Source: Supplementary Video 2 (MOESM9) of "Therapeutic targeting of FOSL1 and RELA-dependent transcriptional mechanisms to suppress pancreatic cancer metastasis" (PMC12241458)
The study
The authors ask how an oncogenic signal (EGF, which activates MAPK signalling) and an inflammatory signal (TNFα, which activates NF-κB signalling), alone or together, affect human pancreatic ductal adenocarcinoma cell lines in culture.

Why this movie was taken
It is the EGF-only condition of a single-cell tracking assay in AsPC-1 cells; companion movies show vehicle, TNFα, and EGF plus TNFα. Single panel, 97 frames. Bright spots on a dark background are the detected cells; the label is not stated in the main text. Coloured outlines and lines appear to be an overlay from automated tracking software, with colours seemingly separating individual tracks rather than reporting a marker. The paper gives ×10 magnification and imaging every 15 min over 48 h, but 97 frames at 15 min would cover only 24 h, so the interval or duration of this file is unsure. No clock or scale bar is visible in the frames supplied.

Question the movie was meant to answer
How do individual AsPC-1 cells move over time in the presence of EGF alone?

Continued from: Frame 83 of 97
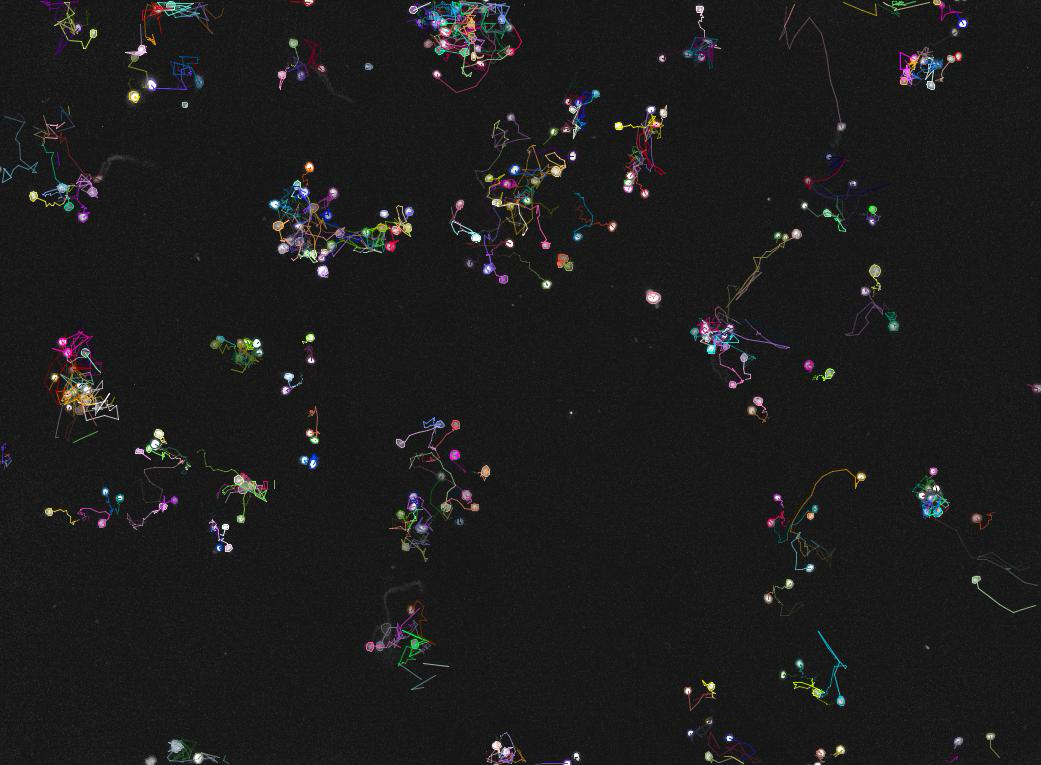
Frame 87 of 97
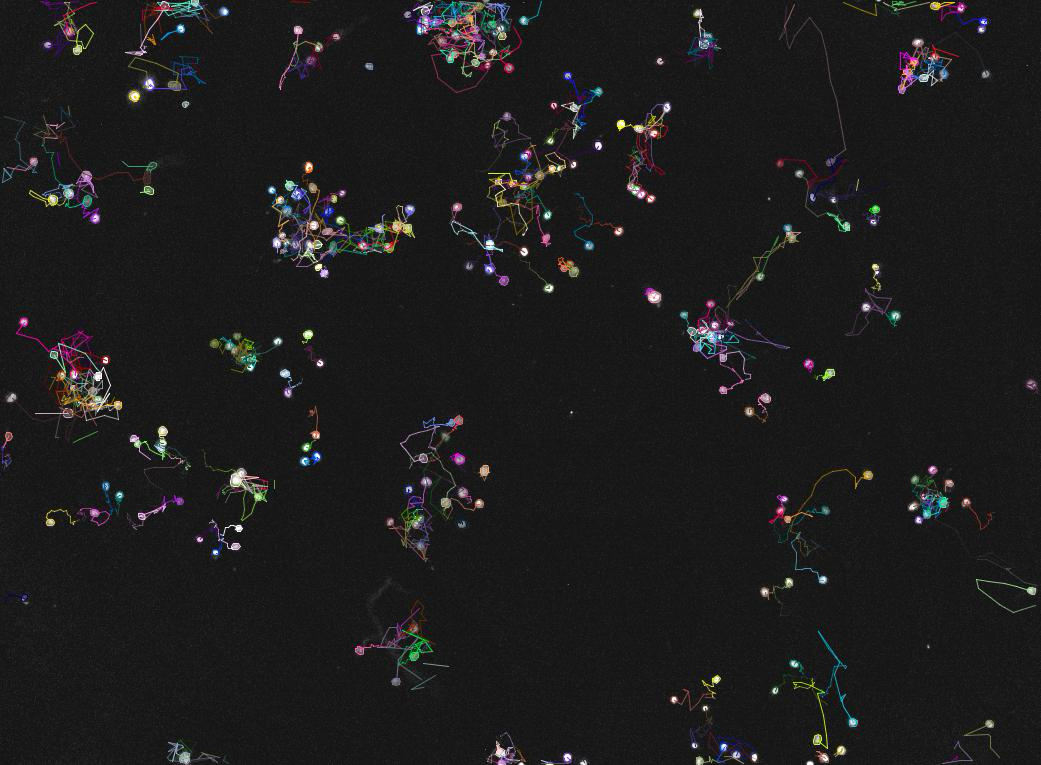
The left-hand cluster now sheds cells from more than one side, after recently taking two back. One cell leaves its top and runs outward to the left, most of it within two frames before slowing. Another leaves the lower flank and keeps going, while a third travels up the opposite edge without detaching. Edge cells probably polarise Rac toward their free side once cadherin grip weakens, perhaps helped by EGF-ERK signalling and crowding. The small cluster beside the newly divided column also releases a cell, toward that column.

The fast cell from the upper margin reaches the small group below and slows there; its nucleus can be followed in every frame, so this is not a mislink, but arrest on arrival would also suit a loosely held cell that has caught and attached. In the file outside the compact cluster, the leader becomes two nuclei, and one daughter of the rear cell drops back, so any link between them is loose. A cell at the right margin likewise reverses.

The column's uppermost sisters separate further and the last pair to divide begins to open, whereas the lowest pair stays adjacent, so respreading differs between sisters. The lower-right arcing runner remains stalled.

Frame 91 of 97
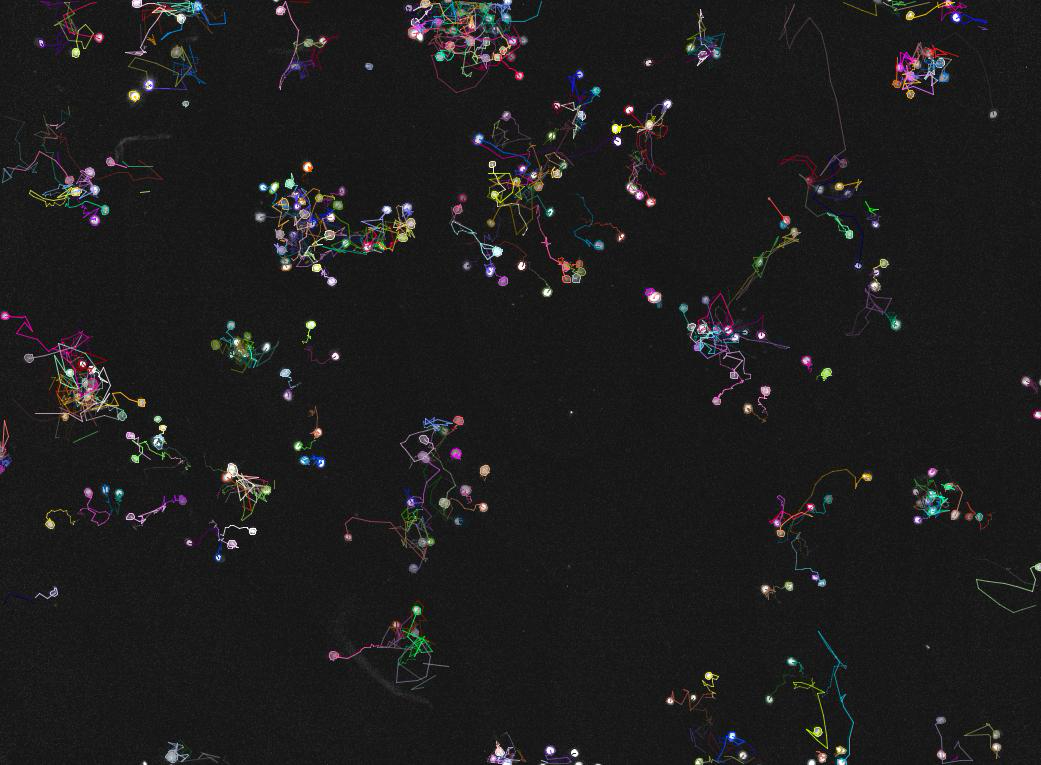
The left-hand cluster is now sending cells out from several edges under EGF. Its earlier leaver reaches the left margin, moving little before a final step. A second cell follows from the same flank over the last two frames, and two others advance side by side from the lower right edge. Rac activity probably turns toward free substrate once margin contacts loosen; crowding may help, and pairs could remain adhesively linked. A cell also leaves the central group below, covering most of its distance early before slowing.

Exits still reverse or end at neighbours: the cell released toward the newly divided column falls back to its small cluster, while one leaving the upper central cluster joins the pair below, which now shows about four nuclei, suggesting division there too. In the column, the top sisters and the last pair to divide part further, and only the lowest pair stays adjacent. The stalled arcing runner condenses into a bright bar in the last frame, as expected of aligned mitotic chromatin, so its long halt led into mitosis.

Fast tracks near the faint drifting streaks may follow debris rather than cells, so I would not count them as EGF-driven motility.

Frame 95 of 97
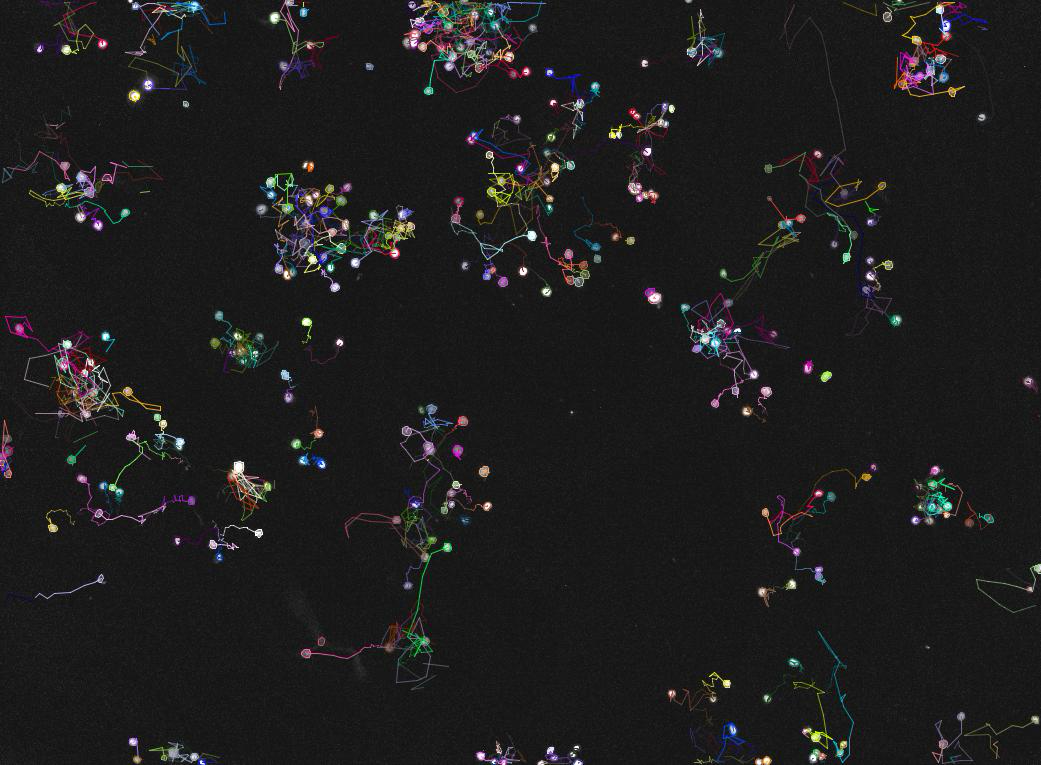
The lower-right arcing runner now divides: just after its nucleus condensed, it separates into two that stay close together. The same cell has thus run, stopped in open substrate and entered mitosis, which fits loss of front-rear polarity and adhesion before rounding, although its halt came several frames earlier.

Traffic between groups continues, and cells leaving one group often end in another. A cell leaves the lowermost cluster below the centre, covers the gap in about three frames and slows beside the lower end of the group above. At lower left, a cell travels down steadily from its small group to the pair below. Polarised fronts carry cells across free substrate; contact probably damps Rac and allows cadherin engagement.

Other exits reverse. The stray beside the central group returns, one cell of the file drops back toward its compact cluster, and at the left-hand cluster the second leaver withdraws, the margin cell turns back and a lower-edge cell retreats. These were excursions rather than lasting departures, consistent with retained adhesion.

A small, irregular, faintly labelled object drifts on near the left margin and is probably debris. In the divided column, only the lowest pair remains adjacent.

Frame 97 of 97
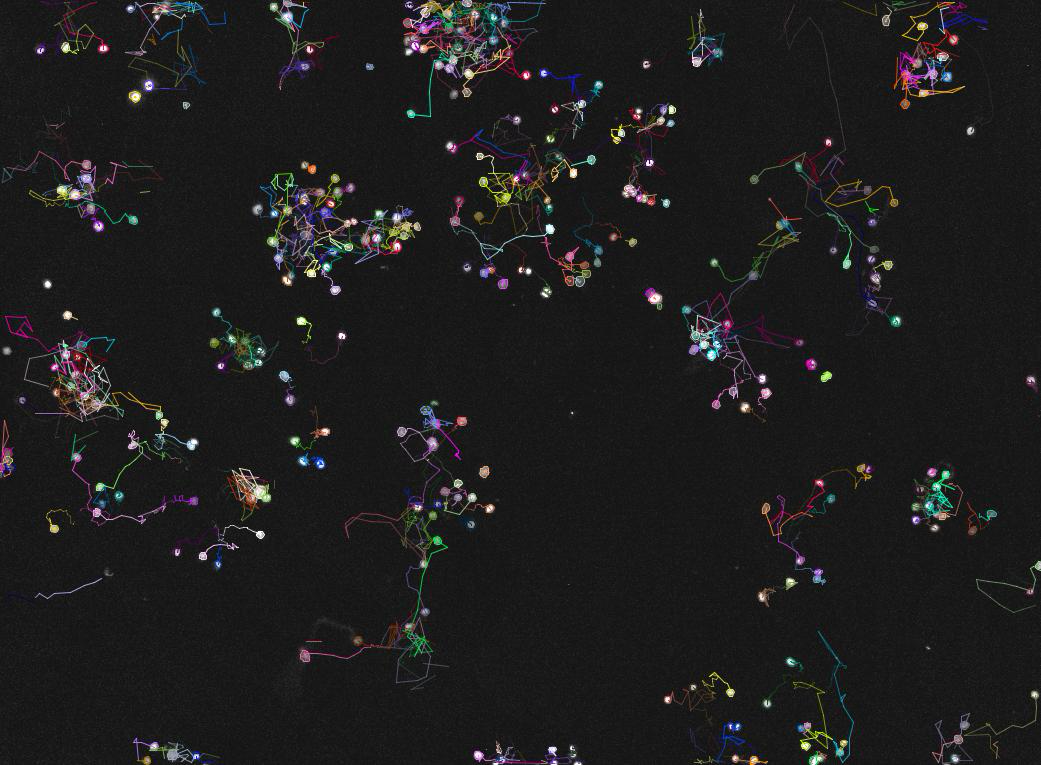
At the end of the movie, AsPC-1 cells under EGF are still exchanging places between groups. One cell that has just left the lower edge of the crowded top cluster heads down, then turns left, consistent with a Rac-driven front being replaced in open space. In the gap below the centre, a cell now travels down toward the cluster from which the earlier migrant came, so traffic there runs both ways.

Other exits reverse: the stray beside the central group rejoins its upper end, and two edge cells draw back into the left-hand cluster, again fitting retained adhesion. Isolated nuclei newly present above that cluster have no traceable origin. The arcing runner's two daughters come to lie side by side, and in the divided column only the lowest pair is still adjacent.

Nuclei are now four to five times as numerous as at the start, so these cells both proliferated and made intermittent, often reversible excursions. Vehicle-treated cells multiply almost as much in their own field, so this growth cannot be credited to EGF, whereas their shorter displacements leave a motility effect possible.

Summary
AsPC-1 cells under EGF behaved as an intermittently motile, proliferating population. In epithelial cells generally, EGFR signals through RAS-ERK and PI3K to Rac-driven protrusion, adhesion turnover and cell-cycle entry; in gastric carcinoma cells EGF raises ruffling and lamellipodial activity within minutes (PMC3459943). Mutant KRAS probably adds baseline drive here. None of these molecules was imaged.

About seventy nuclei, many paired or clustered, were present at frame 1. By frame 13 some cells moved while others stayed still. From about frame 20 to 38 one solitary cell made a long, nearly straight run of some fourteen nuclear widths, then hardly moved again. Nuclear doubling became frequent from frame 25, and sisters began separating by frame 49. During frames 49–74 cells left groups, crossed open substrate and often stopped at others. The column left of centre doubled in frames 77–82. In frames 79–97 cells repeatedly left cluster edges and returned. By the end nuclei had increased four- to fivefold, roughly one doubling per 45 frames, though some probably entered from the margins or settled.

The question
The movie answers this partly. Individual cells move intermittently and very unequally: most stay near their starting group, some make curved or looping paths, and a few make long directed runs (frames 20–38, 50–57). Motility switches within one cell's history: cells move, pause and divide (frames 36, 60), and the lower-right arcing runner stopped in open space by frame 83 and divided at frame 92. Runs often end at other cells (frames 60, 68, 95), and exits from groups frequently reverse (frames 79, 83, 95, 97).

In the vehicle movie cells also multiplied, about 3.7-fold, so division is not specific to EGF. Net displacement over twelve frames was about 1.2 nuclear widths under EGF and 0.7 under vehicle, and step length grew late in the movie only with EGF. Greater motility with EGF is therefore likely, but this is one field per condition, the TNFα-only movie shows similarly large displacements, and density and linking errors contribute. Absolute speeds are unsafe because interval and scale are uncertain. A fast small object from the left margin, streak-associated tracks and the fast upper-margin cell should not be counted as crawling.

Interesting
1. Related cells may keep cycle timing. The two former neighbours left of centre divided at frames 33 and 36, and their four descendants at frames 77, 79, 79 and 82, giving cycles of 43–46 frames. Cycle lengths of sisters and cousins are known to be correlated in other cancer cells (PMC7018508). At 15 min this would be about 11 h, implausibly short for a line described as slow-growing (PMC9331846); at 30 min it is about 22 h and fits 48 h of imaging. I am fairly confident in the lineage, less in the interval. Check metadata; test with manual lineages and a FUCCI reporter.

2. Clusters may tether leavers. Repeated returns could reflect retained cadherin contacts, an adhesive trail or attraction. The reversals are fairly clear, the cause is not. Image labelled E-cadherin and membranes, then block E-cadherin.

3. The long-distance runner had a large nucleus at frame 1 and stayed single until about frame 80, then showed a smaller, dimmer body and a fragment beside it. It might be polyploid with a failed or unequal mitosis, or fragmenting. Confidence is low, from one cell. Measure DNA content and cycle markers against persistence across many cells.

